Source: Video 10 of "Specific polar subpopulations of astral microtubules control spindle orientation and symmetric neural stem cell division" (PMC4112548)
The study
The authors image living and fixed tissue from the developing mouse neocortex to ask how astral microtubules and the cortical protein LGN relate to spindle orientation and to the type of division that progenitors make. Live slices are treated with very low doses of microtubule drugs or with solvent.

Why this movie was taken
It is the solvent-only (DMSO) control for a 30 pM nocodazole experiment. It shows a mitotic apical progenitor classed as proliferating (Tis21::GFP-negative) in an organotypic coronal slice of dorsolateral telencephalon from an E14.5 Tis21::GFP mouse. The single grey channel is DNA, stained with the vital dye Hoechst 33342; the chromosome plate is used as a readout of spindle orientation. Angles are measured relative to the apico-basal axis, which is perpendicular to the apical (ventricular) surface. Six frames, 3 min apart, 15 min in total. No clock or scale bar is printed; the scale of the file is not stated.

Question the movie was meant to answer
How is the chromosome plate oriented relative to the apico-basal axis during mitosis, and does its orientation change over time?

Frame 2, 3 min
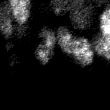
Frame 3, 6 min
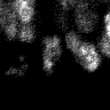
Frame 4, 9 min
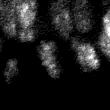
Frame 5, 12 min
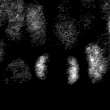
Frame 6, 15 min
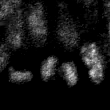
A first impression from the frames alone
A second, adjacent chromosome plate may be turning in three dimensions toward a spindle near the apico-basal axis. Frames: this body is a narrow bar near the apico-basal axis at 9 min, a faint disc at 12 min and a brighter bar parallel to the ventricular surface at 15 min. Both bars and the disc have roughly the same long dimension. Inference: one disc-shaped plate could look like this if seen edge-on, face-on and edge-on again, and a thin plate seen face-on should be dimmer per pixel, as the disc is. If so, this plate turned by about 90° beside a progenitor dividing almost planarly, far more than that cell's rocking, in a solvent control. Against it, the fragments at 6 min and changes in other nuclei show that focus moved, so different DNA bodies could have entered the section. The final bar is also about as long as one sister set of the dividing cell and clearly shorter than that cell's plate, so it could be one anaphase set whose partner is out of plane.

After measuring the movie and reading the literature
Neighbour's apparent chromosome-plate turn is unproven
One small clump of DNA beside the dividing brain stem cell looks like an upright bar, then a faint disc, then a flat bar, but with a single imaged plane we cannot tell a turning chromosome plate from a changing slice, and such turning is already known in these cells.

The deciding tests, neighbouring z-planes and a centrosome or membrane label, cannot be run on this file. What follows concerns 1 DNA body.

Apical progenitors divide at the ventricular surface. Their chromosomes form a disc that looks like a bar from the edge and a rounded rosette face-on. Did a neighbour of the filmed cell swing its plate through about 90 degrees?

The shapes are real: an upright bar at 9 min (24 x 13 px, -18 degrees), a dim patchy disc at 12 min (26 x 19 px) and a brighter flat bar at 15 min (27 x 15 px, 83 degrees), at several thresholds. Fig. 9A shows the 6 min fragments to be a broad tilted oval, already closer to flat than upright. The course is flat, upright, disc, flat, not a single simple swing.

Evidence against a plain turn: the body's signal nearly doubles from 12 to 15 min, as if it were entering the section. It is no longer than a sister set (26-30 px) and well short of the neighbouring metaphase plate (41-43 px), so it may be an off-centre slice, an unfinished plate or one anaphase set. The image above it changed most between bar and disc (match 0.68, other intervals 0.83-0.92).

Evidence for a turn, and against my reading: signal is almost unchanged from bar to disc (10,626 and 10,056), although the section changed most there. The doubling comes in a step where overlying nuclei were fairly stable (0.84). Matches of 0.60-0.70 also occur in Videos 11 and 12. Position stays consistent after alignment. Dimness does not decide by itself: a model face-on disc, centred, ranges from about equal to an edge-on one to about 0.6 times as bright.

Among 5 other movies, 1 has an ambiguous ring-bar-oval-bar neighbour (Video 1); none has a clean repeat. Of 62 linked steps in six movies, 5 turned 45 degrees or more, 2 of them this body.

The source paper shows the body in Fig. 9A without comment. It states that plates tilt and rotate around the apico-basal axis and shows both views. Steep tilts are plotted for neurogenic and basal progenitors, not proliferating ones. Haydar et al. 2003 could not be opened; PMC12179144 reports spindle rotation in organoid radial glia and cites it.

Judgement: most likely a mitotic neighbour seen at changing depth, with an unknown share of real turning (50%); a true 90 degree turn, about 27%. Cause untested. Even if true, it is a large instance of known behaviour.

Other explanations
1. One plate truly turned about 90 deg to a spindle near the apico-basal axis (about 27%). For: similar long dimension in all three frames; position compatible; signal conserved from bar to disc; bar and disc are the expected front and side views (Fig. 2A); disc-to-first-bar brightness 0.68 fits some centred face-on discs (assumed optical depth). Against: short for a metaphase plate; near-doubling of signal afterwards; the track starts almost flat at 6 min.
2. The final bar is one anaphase set, sister out of plane (about 13%). For: 27 px matches sister sets of 26-30 px. Against: no partner seen. It could also follow a real turn.
3. Different cells in different frames (about 10%). For: crowded row, 0.68 match. Against: consistent aligned position.
Noise or a file artefact is unlikely: the body spans hundreds of pixels and is in the printed panels.

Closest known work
Nearest opened: PMC4112548 (source). Same tissue and readout; states tilt and rotation about the apico-basal axis, shows bar and face-on views. Differs: does not analyse this cell.
Nearest opened outside it: PMC12179144 (passages). Measures spindle rotation in radial glia in organoid slices at 5 min, with DMSO controls. Differs: organoids, tubulin label.
PMC151436, Haydar et al. 2003, 'Mitotic spindle rotation and mode of cell division in the developing telencephalon': tried, not openable; known here only through citations, including that non-horizontal divisions in mouse radial glia rotate more.
PMC3814721 (opened): zebrafish retina; no match for 'rotat'. PMC4058081 (opened): p600; no match for rotation or live imaging terms.
Left as new if true: only the size and speed of the turn in one unclassified neighbour.

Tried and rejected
- Dimness as proof of a face-on view: rejected; the model shows it depends on unknown optical depth and offset.
- Section drift as a full explanation of bar to disc: not supported by the nearly constant signal.
- Counting large turns as a null rate: weak, since links mix cells and merges.
- 'Fragments' at 6 min as debris: rejected, the print shows a continuous oval.
- Searches for rotation studies gave no closer open paper; Adams 1996 was not found.

